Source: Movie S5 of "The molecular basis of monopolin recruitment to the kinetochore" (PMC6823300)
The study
The authors combine comparative genomics, crystal structures and yeast genetics to study how the monopolin complex binds the kinetochore protein Dsn1, and test point mutations in Dsn1's N-terminal region for their effect on sister kinetochore behaviour in budding yeast meiosis.

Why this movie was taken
It is the example for a Dsn1 Box 3 mutant, V104D F107D. Living Saccharomyces cerevisiae cells were put in sporulation medium for about 2 h, then filmed. Cyan is CEN5-GFP, marking the centromere of only one of the two chromosome V homologs, so it follows one pair of sister chromatids. Red is Mtw1-tdTomato, a kinetochore marker used to follow progress through meiosis; the paper says strains in this assay also carry Pds1-tdTomato, whose destruction marks anaphase I onset. Single panel, maximum-intensity projection with adjusted contrast; letters A and B label cells. Frames in the related figure are 15 min apart. The scale bar appears to read 2 µm; the printed clock is too small to read reliably.

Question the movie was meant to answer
In this mutant, where do the CEN5-GFP-marked sister centromeres go, relative to the kinetochores, as cells pass through the meiotic divisions?

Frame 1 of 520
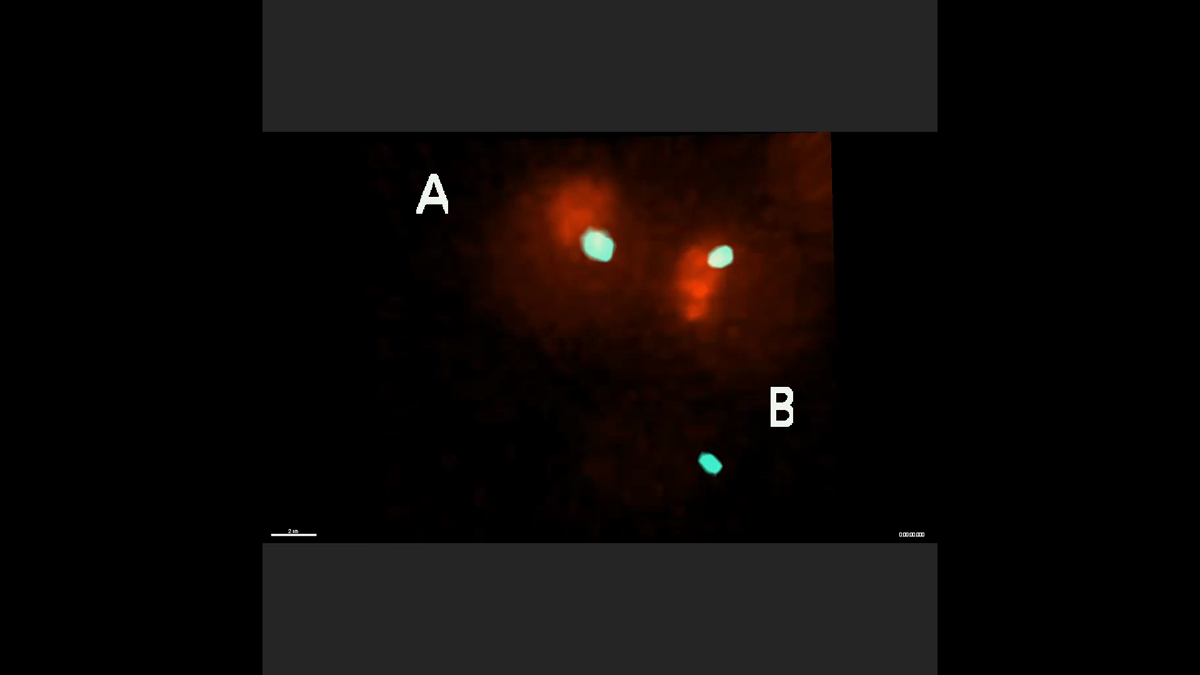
These budding yeast cells are in early meiosis, with the sister centromeres of the tagged chromosome V still together. Each sister's kinetochore links its centromere to a spindle microtubule. In normal meiosis I, monopolin (Csm1, Lrs4, Mam1 and the kinase Hrr25) binds Dsn1, part of the same MIND complex as Mtw1, and fuses the two sister kinetochores so both are pulled to one pole while homologs separate. Sisters part only in meiosis II. The V104D F107D change puts negative charges in place of hydrophobic residues in Dsn1 Box 3, which could weaken this link. If it does, sister CEN5-GFP dots should be pulled apart during meiosis I, though pericentromeric cohesin, protected by shugoshin, could still hold them near each other.

For now, the upper two nuclei each carry a single CEN5-GFP focus at the edge of the tdTomato signal, so the sisters are cohered or too close to resolve. The tdTomato signal is a diffuse patch in the cell beside A and an elongated, clumpy cluster in its neighbour. Neither shows two separated kinetochore masses, so probably neither has reached anaphase I. The diffuse part may be nuclear Pds1, but both proteins share the fluorophore. A third CEN5-GFP focus lies below, where tdTomato is too faint to stage the cell.

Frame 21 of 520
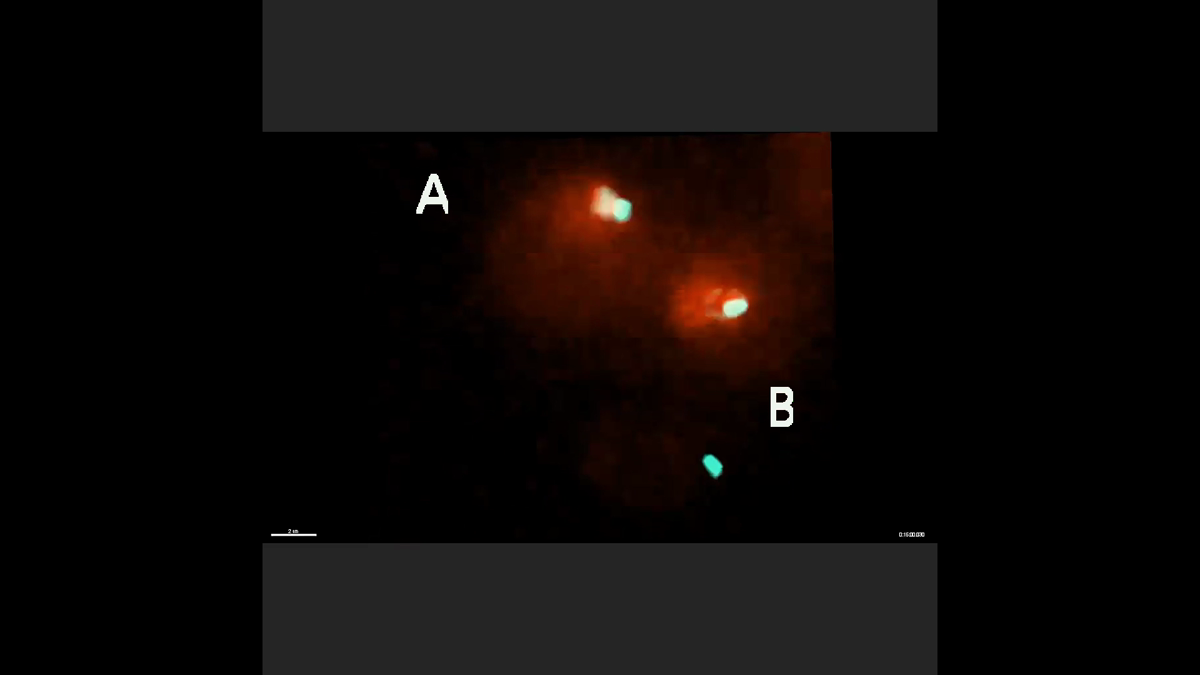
The kinetochores in the upper two cells have rearranged over 15 minutes, by the movie's clock, without clearly gathering, so both cells are probably still in prophase I. In the neighbour of cell A, the elongated, clumpy tdTomato cluster has become a rounder, mottled patch about as large as before, with CEN5-GFP at its edge. In cell A the patch is diffuse, and its brightest tdTomato signal now coincides with CEN5-GFP, so the tagged centromere may have its own Mtw1 there, away from most other kinetochores. In budding yeast prophase I the outer kinetochore is taken apart and no bipolar spindle forms [PMC8254699], which would leave centromeres free to move. A nucleus turning end-on in the projection could also change the cluster's outline.

In cell A, CEN5-GFP shows a pale patch abutting a smaller focus. This could be two sisters briefly resolved, or one focus overlapping Mtw1, so it is not yet evidence of sister separation. Neither nucleus shows two separated kinetochore masses, so anaphase I is not evident. The lower cell keeps its single focus.

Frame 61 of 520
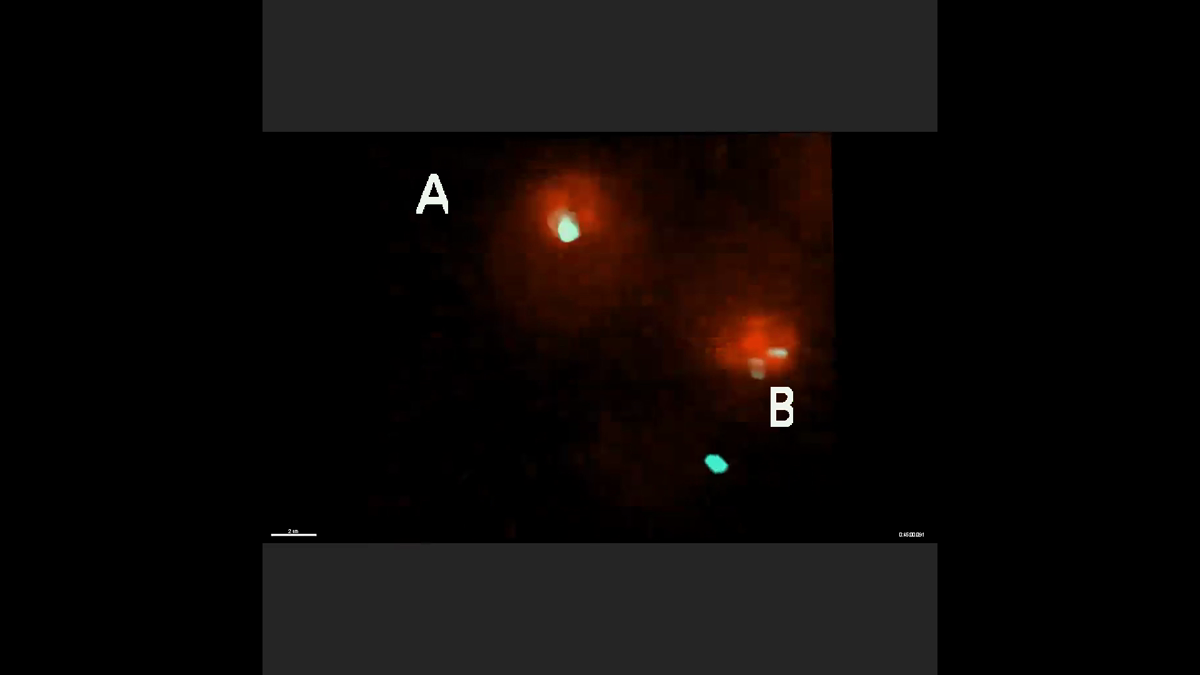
In the neighbour of cell A (probably cell B), the tagged sister centromeres may be resolved as a pair for the moment inside a still-undivided nucleus. One CEN5-GFP focus has been replaced by two dimmer ones about 1 µm apart, at the edge of a single tdTomato patch, as expected if one bright pair had split into two sisters. Opposing spindle pull on unfused sister kinetochores is an unlikely cause this early, because the patch still looks like prophase I, when outer kinetochores are dismantled and a bipolar spindle is held back [PMC8254699]. Loosely held sisters moving with the prophase chromosomes could separate this far. So could one centromere caught twice as the nucleus moved during the z-stack. In another Dsn1 mutant of the same study, a cell scored as sending both sisters to one pole shows a similar pair about 1 µm apart before meiosis I, so this doubling does not itself report the Box 3 defect.

The tdTomato patch persists without dividing, so nothing yet marks anaphase I. In cell A, the earlier double signal became one focus and then a focus with a faint flank, so it was not a lasting split. The lower cell is unchanged.

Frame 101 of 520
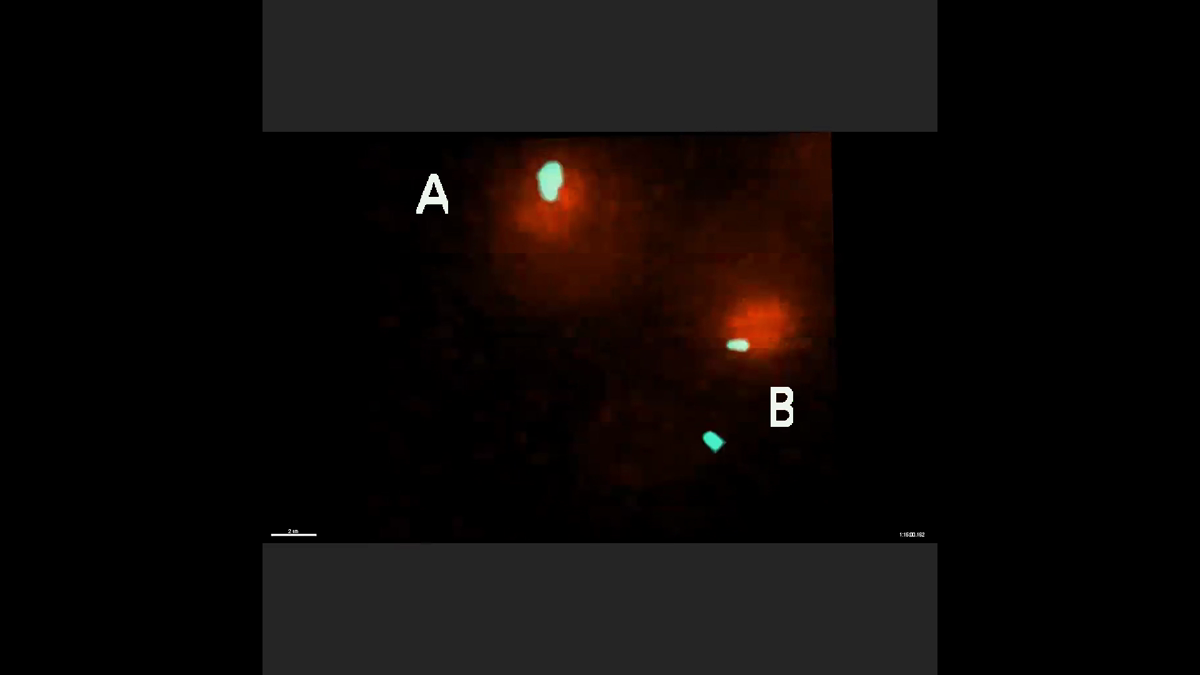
The tagged sister centromeres in cell B are together again, so the two foci of the last note were not a lasting separation. Fifteen minutes later the nucleus shows one dim CEN5-GFP focus, and after another fifteen one brighter focus on the opposite side of the tdTomato patch. Brief stretching followed by recoil under cohesin could do this, but so could a centromere caught twice while moving during the z-stack, and the second now seems more likely to me. Swapping sides fits a mobile centromere or a rotating nucleus. In other budding yeast studies, prophase I chromosomes move vigorously, led by telomeres, while centromeres are released from the spindle poles.

Cell A's centromere has moved to the nuclear edge, where its single focus has just become larger and elongated. That could be two overlapping sisters, but one time point cannot separate this from motion. Both cells keep one undivided, diffuse tdTomato patch, consistent with Pds1 still being present, so anaphase I is not evident by 1 h 15 min. The lower cell keeps one focus.

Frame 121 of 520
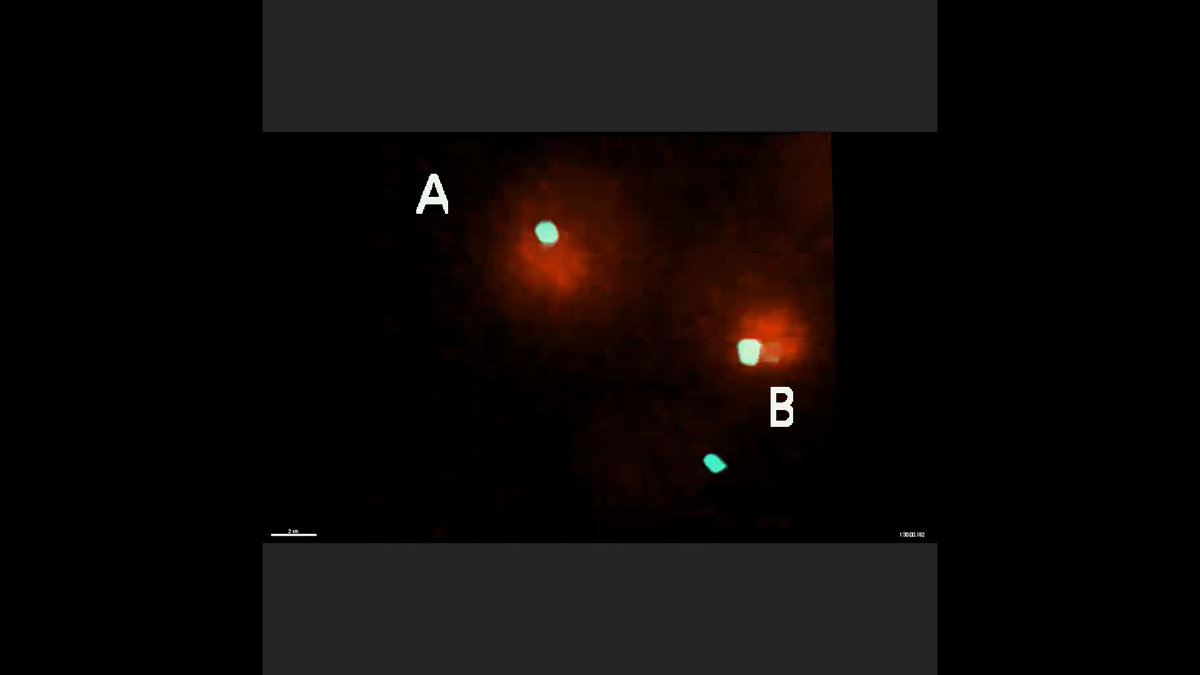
Both labelled cells still hold their tagged sister centromeres together in one undivided nucleus at 1 h 30 min, so meiosis I segregation has not visibly begun. In cell A, the enlarged CEN5-GFP signal has returned to one compact, round focus, so the earlier elongation was not a lasting split and was probably motion or brief loosening. The focus and the tdTomato patch have moved together by about 2 µm, with the centromere still at the same edge, which suggests the whole nucleus moved. The lower cell's focus shifted about 1 µm the same way, so some of this may be drift of the cells.

In cell B, CEN5-GFP is a bright focus with a faint flank reaching into the tdTomato patch. A sister stretched toward the kinetochores could look like this, but the flank is too weak to count as a second centromere. The tdTomato signal remains one diffuse mass in each cell, consistent with Pds1 persisting, so cohesin is probably still uncleaved.

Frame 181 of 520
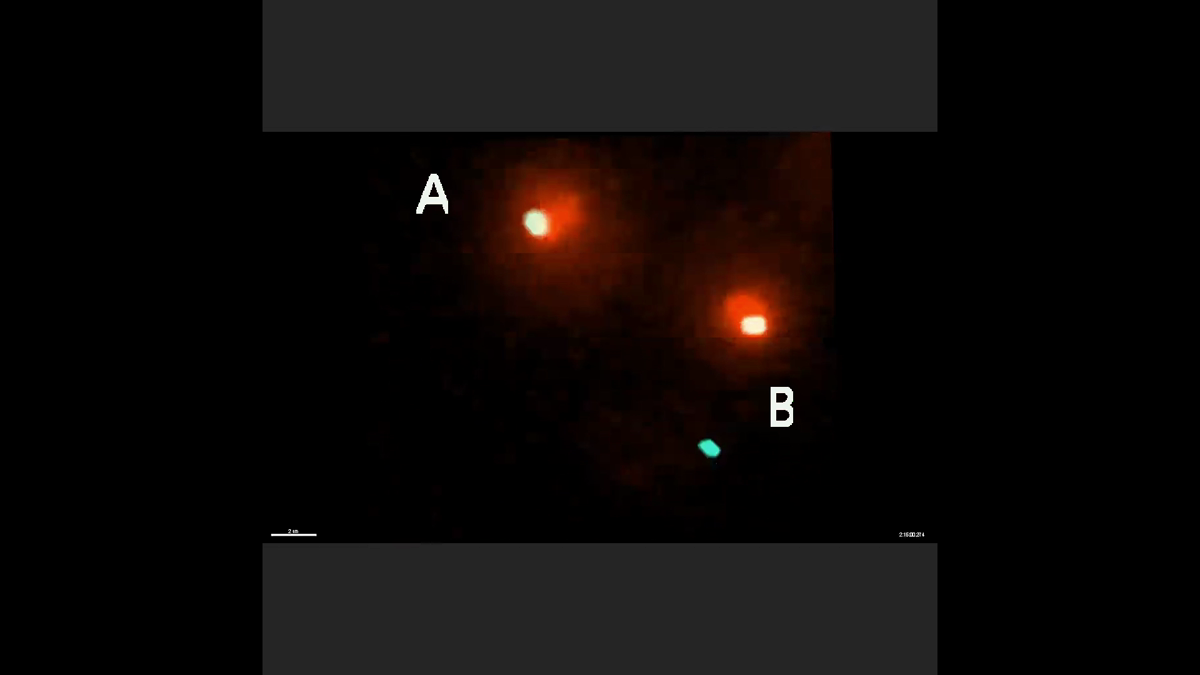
Both cells now appear to have regathered their kinetochores, probably as they leave prophase I and build the first meiotic spindle. By 1 h 45 min the broad tdTomato patch has condensed abruptly in both, its bright core shrinking from about 5 to 2 square micrometres in cell A and from about 4 to 2.5 in cell B while becoming brighter. The core then broadens somewhat but stays brighter than before through 2 h 15 min. Because the brightening lasts over three time points, it is good evidence for a change of state. Microtubules recapturing centromeres near the spindle poles would concentrate Mtw1, while accumulating nuclear Pds1 could add brightness.

The tagged sisters stay together, as one CEN5-GFP focus within or beside each cluster. In cell B the focus lengthens at 2 h and then shortens, so sisters may be under slight tension, but motion could do the same. At 2 h, cell A's kinetochore signal flanks its centromere on both sides, perhaps a short spindle, but this does not persist. Anaphase I is still not evident.

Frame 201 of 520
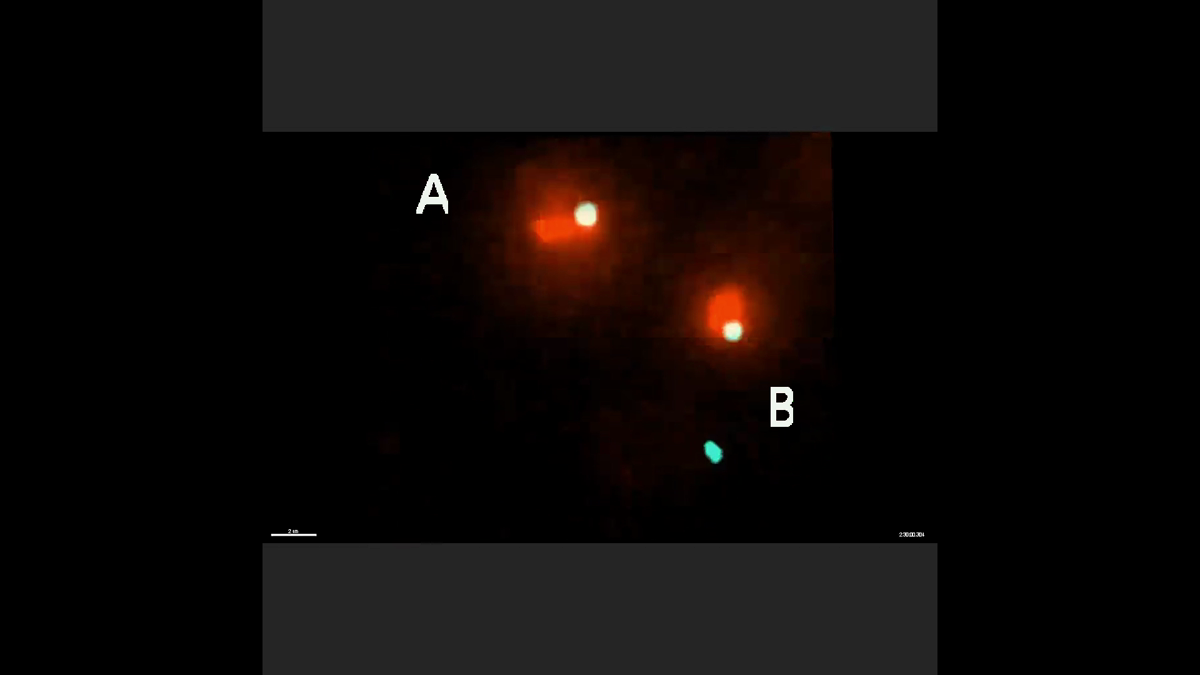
The kinetochores in both cells now probably lie on a short meiosis I spindle, with the tagged sister centromeres still together near one end. In cell A the tdTomato cluster has drawn out into a bar about 2 µm long, while in cell B the cluster stays compact, about 2.2 µm across including the centromere. Homologs pulled toward opposite poles while still linked could stretch Mtw1 as in A, although a turning nucleus would also change the cluster's outline.

Each cell has one compact CEN5-GFP focus at an end of its cluster. In cell A it has switched ends, moving about 2 µm, so either the centromere crossed the spindle or the whole nucleus turned. In cell B the oblong focus has become round and now sits at the cluster's edge, so there is no sustained sign of sisters being stretched apart. An end position would fit both sisters facing one pole, but cohesin could also hide faulty attachment. The tdTomato mass remains bright and undivided, so anaphase I is not evident by 2 h 30 min.

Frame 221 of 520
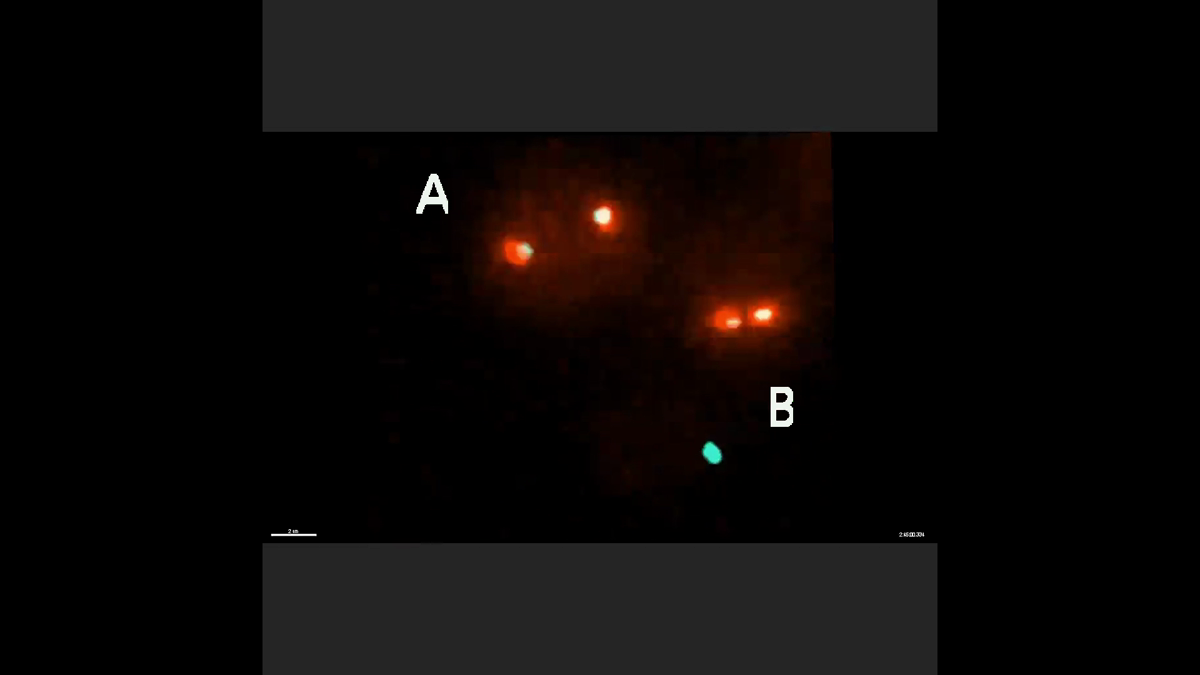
Both cells have now probably entered anaphase I, and in each the tagged sister centromeres have gone to opposite kinetochore masses instead of travelling together. By 2 h 45 min the single tdTomato cluster has become two compact ones, about 4 µm apart in cell A and 1.6 µm in cell B. The nuclear haze has dimmed, especially in A, as Pds1 destruction would predict. Each mass carries its own CEN5-GFP focus, so the sisters were probably attached to opposite poles, as expected if the Box 3 mutation weakens monopolin's hold on Dsn1. This outcome argues against my earlier suggestion that the end position meant both sisters faced one pole.

Most foci lie on the inward side of their masses, consistent with kinetochores leading and chromatin trailing. Cell B may be earlier in anaphase, with cohesin perhaps still restraining its sisters. The wide gap in A suggests pericentromeric cohesin has stretched or been lost, which neither marker shows directly.

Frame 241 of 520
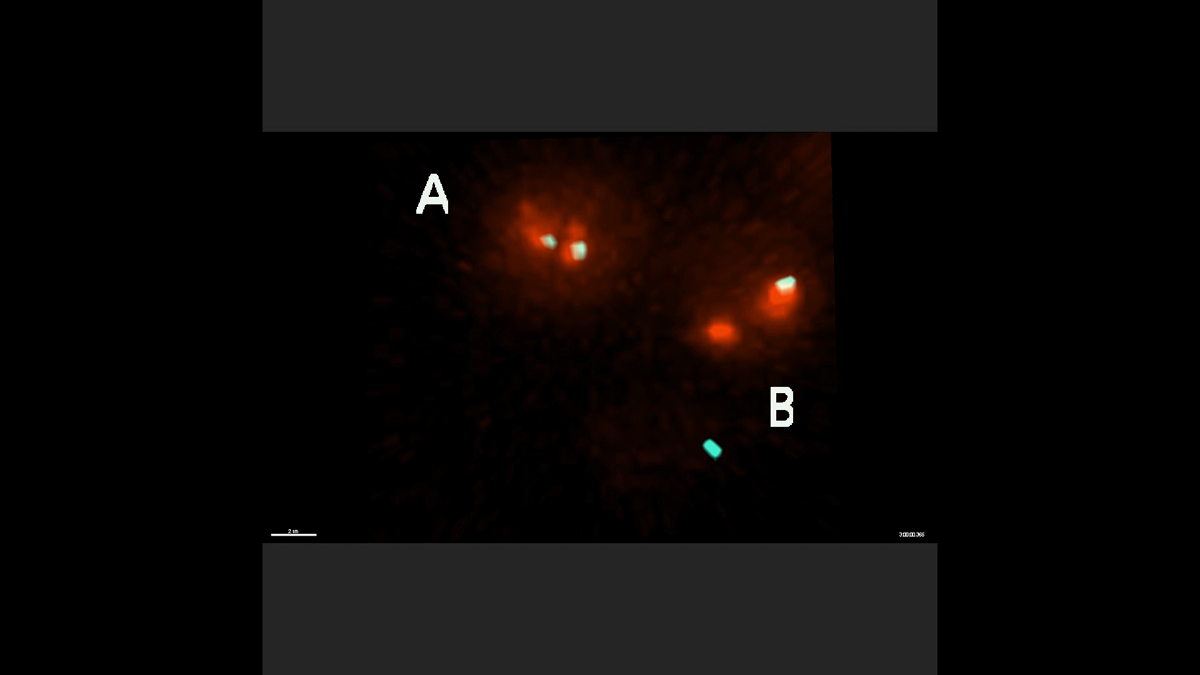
Cell B's kinetochores have moved farther apart, from about 1.6 to 3.2 µm, consistent with continuing anaphase I, but only one mass still carries a CEN5-GFP focus, a large one. The other mass shows no trace of GFP. Both sisters may now share this pole, if pericentromeric cohesin drew them back together when one attachment gave way. Alternatively, the second sister is hidden behind the first or has dropped below the display threshold. This weakens my reading of cell B's earlier split as opposite-pole segregation without overturning it.

In cell A the sisters remain with separate kinetochore masses, now only about 1.5 µm apart. Meiosis I spindle disassembly is probably the main cause, because in other Dsn1 mutant cells of the same study that send both sisters to one pole, the masses also come back, from about 4.5 to 3 µm within 15 to 30 minutes. Residual cohesin recoiling or a tilted nucleus could add to A's closer approach. Each mass has dimmed and spread into an elongated or two-lobed cluster, perhaps the start of two meiosis II spindles. The nuclear haze has not recovered, so Pds1 reaccumulation is not evident.

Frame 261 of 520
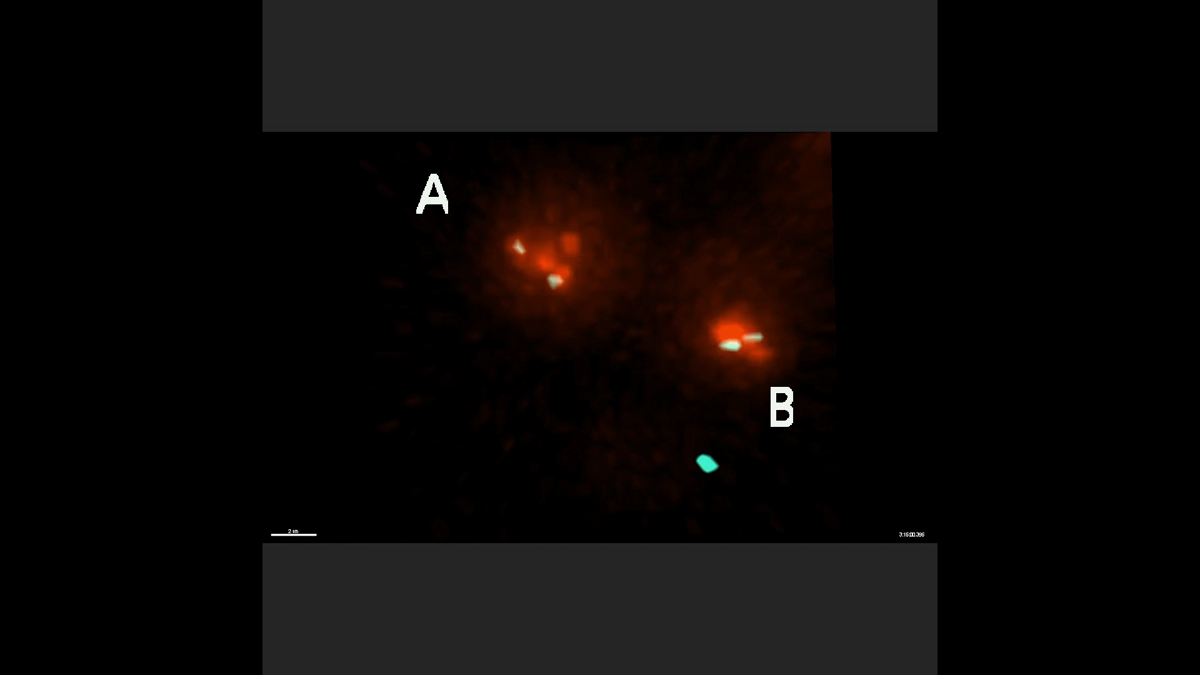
Cell A is probably on its meiosis II spindles, with its tagged sisters still apart. By 3 h 15 min its two elongated kinetochore clusters have resolved into about four patches, as two short spindles would give. The two CEN5-GFP foci sit at different outlying patches, about 2.1 µm apart instead of 1.4 µm. Because the patches have rearranged, I cannot tell which meiosis I mass each one came from.

Cell B seems to follow one time point behind. Its kinetochore masses have come back from about 3.2 to 1.5 µm apart, as A's did, probably because the anaphase I spindle has disassembled. Two CEN5-GFP foci are visible again, about 1 µm apart, one against the brighter mass and a dimmer one near the smaller mass. They could be sisters that meiosis I had already separated, one of them hidden at 3 h. They could also be sisters that shared a pole and are splitting only now, because meiosis II spindle tension parts sister CEN5 foci soon after anaphase I even in wild type [PMC6547162]. With the masses this close, their poles cannot be assigned.

